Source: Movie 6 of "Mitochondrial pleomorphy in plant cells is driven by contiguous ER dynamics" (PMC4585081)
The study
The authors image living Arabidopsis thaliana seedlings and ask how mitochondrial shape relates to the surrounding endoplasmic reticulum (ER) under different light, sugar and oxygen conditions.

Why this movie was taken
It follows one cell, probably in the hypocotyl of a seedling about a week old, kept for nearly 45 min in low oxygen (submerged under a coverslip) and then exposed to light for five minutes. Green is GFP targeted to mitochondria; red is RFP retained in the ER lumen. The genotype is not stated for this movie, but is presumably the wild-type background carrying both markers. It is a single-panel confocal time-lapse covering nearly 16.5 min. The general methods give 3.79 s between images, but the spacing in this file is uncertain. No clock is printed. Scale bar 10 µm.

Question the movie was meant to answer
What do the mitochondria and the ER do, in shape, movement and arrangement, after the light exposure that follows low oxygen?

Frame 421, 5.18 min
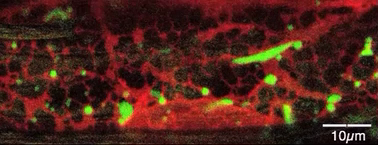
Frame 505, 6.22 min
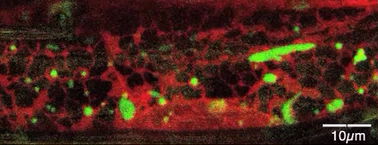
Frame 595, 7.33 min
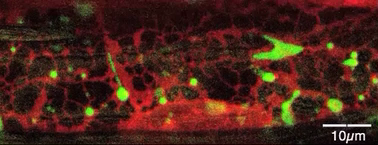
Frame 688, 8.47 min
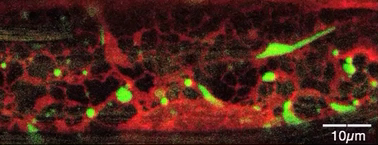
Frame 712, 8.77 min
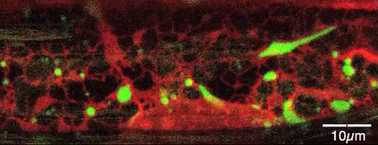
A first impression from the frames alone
Three successive mitochondrial bodies leave along the same line in the same direction, the last after the ER strand has faded. The far body of the thread-linked mitochondrion leaves along this strand at about 4.5 min, the hollow fragment at about 8.4 min, and the fine tubule at about 10.8 min. All move away from the dense ER. By the third run the ER strand is much fainter than before, yet the path is still used. A one-way path that outlasts most of its ER signal suggests a polarised actin bundle as the track, with the ER strand as another user of it. That bears on whether ER guides mitochondria or both follow actin.

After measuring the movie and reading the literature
Mitochondria take one ER lane, one way
In one plant cell recovering from low oxygen, three of three clearly tracked mitochondrial pieces travelled one after another in the same direction along one strand of endoplasmic reticulum, but the strand had dimmed only partly, not disappeared, when the third one used it.

Whether actin or the ER itself moves these mitochondria cannot be decided here: no file has an actin marker or inhibitor, and the event was counted on one strand in one cell. What is seen is narrower. Three of three clearly tracked mitochondrial pieces leave along one strand of endoplasmic reticulum (ER), all away from the dense ER. The first two are drawn out of the same giant mitochondrion and break free; the third is a fine tubule that comes from the edge of the dense ER, climbs another strand, slips past the giant mitochondrion and joins the common line only in its upper part. Kymographs show three distal tracks and no proximal one over 224 distinct scans. Mean tip speeds are 0.35, 0.29 and 0.53 um/s, with about 15% uncertainty. The upper paths agree to within about 2 um, comparable with the strand's width.

The fading that carried the first reader's argument is only partial. At the third run the upper strand keeps about 70% of its first contrast and stands out more than at any of 20 shifted positions; its lower part is no weaker than in the first run. Against this, the dense ER dimmed by only 20%, the whole strand ranked second of 21, and ER ahead of the third tip was less outstanding than before. A cut at frame 712 hides perhaps a minute. Clear fading comes after the third run. The movie therefore does not show a path that outlasts its ER.

In one run the speeds could be compared. Beside the second piece a bright ER patch also shifts distally, at 0.1 um/s or less, while the mitochondrion makes 0.29 um/s. It was not simply carried with that patch. The marker fills the ER lumen, so membrane movement is untested and pulling by ER contacts stays possible. Elsewhere in time the ER pattern shows little or no net shift.

The likeliest cause, from established knowledge, is myosin-driven travel on a polarised actin bundle shared with the ER strand. Three runs, two from one parent, are weak evidence by themselves. None of four other movies opened gives a demonstrated repeat (Movie 2 not scored).

The source paper reports stretching, a thin projection and fission, and allows that actin and myosin may be involved without testing it. Root-hair work with labelled actin already reports that direction stays constant along a filament and that opposite directions use different filaments. This is a small, untested new instance of that rule; an actin marker with the same kymograph would decide it.

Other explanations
1. ER strand membrane itself is the puller or guide (the source paper's view, through contact with contiguous ER). About 18%. For: the strand is present under all 3 runs and the ER patch moves the same way in run 2. Against: body 2 moves about 3 times faster or more than that patch; but lumenal RFP edges do not report membrane speed and only one run was measured, so it is not excluded.
2. Bulk cytoplasmic flow along the strand. About 8%. For: ER patch and mitochondrion go the same way. Against: the neighbouring giant mitochondrion stays almost fixed while thin bodies move past it, and body and ER speeds differ.
3. Chance agreement of direction, or elastic release after fission. About 4%. For: n = 3. Against: body 2 recoils first and then travels about 11 um, and run 1 speeds up far from its parent.
4. Artefact (repeated frames, cut, drift, bleaching). Rejected for the runs, since neighbours stay put; bleaching or a focus change may cause part of the partial fading and was not separated from real loss of ER.

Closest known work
NEAREST: PMC2694364 (opened in passages), Arabidopsis root hairs with actin and mitochondria both labelled: mitochondria follow actin filaments, opposite directions use distinct filaments, and direction stays unchanged along a given filament. Same: one-way use of a track. Differs: root hair, actin seen, no ER channel in the passages read, no low oxygen. LEFT AS NEW: only the setting, one cell recovering from low oxygen in which fission pieces and one passing tubule share an ER strand, with one body-versus-ER speed comparison.
PMC3953408 (opened in passages), root hairs: bundles of uniform polarity, circular bundles as tracks for turnaround.
PMC4033215 (opened in passages): ER remodelling and the movement of other organelles both depend on actin and class XI myosins; it cites Ueda et al. 2010 for ER streaming.
PMC4585081 (source, opened): ER-led stretching and fission.
PMC7125145 (abstract only): Miro2 attaches mitochondria to ER and affects motility in tobacco.
PMC13680970 (abstract only): tests indirect organelle-on-organelle and flow effects.
PMC10998583 (abstract only): tension-driven tail fission with ER wrapping, not a plant track study.

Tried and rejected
Disappearance of the strand before run 3: rejected by contrast against flanks and 20 shifted lines, though partial dimming of the upper part remains.
Identical line for all three: only in the upper strand; run 3 has a different lower path.
Reverse runs: none found in kymographs, apart from the recoil of body 2.
ER pattern velocity by row-profile correlation: mostly 0 to -1 px per scan and weak, a result that does not support steady distal ER streaming; at frames 800-925, which span run 3, best shift was 0 to +1. Only frames 600-711 gave a growing distal shift (-1, -2, -4 px at lags 1, 2, 3).
Drift estimate from the top-left box was unstable (outliers to 30 px) and not used; fixed neighbours served instead.
Row y=44 in the ridge measure picked another ER element in the last two windows (x=90) and was ignored.
Automatic track of the fourth dot linked different objects, so its slope is meaningless.

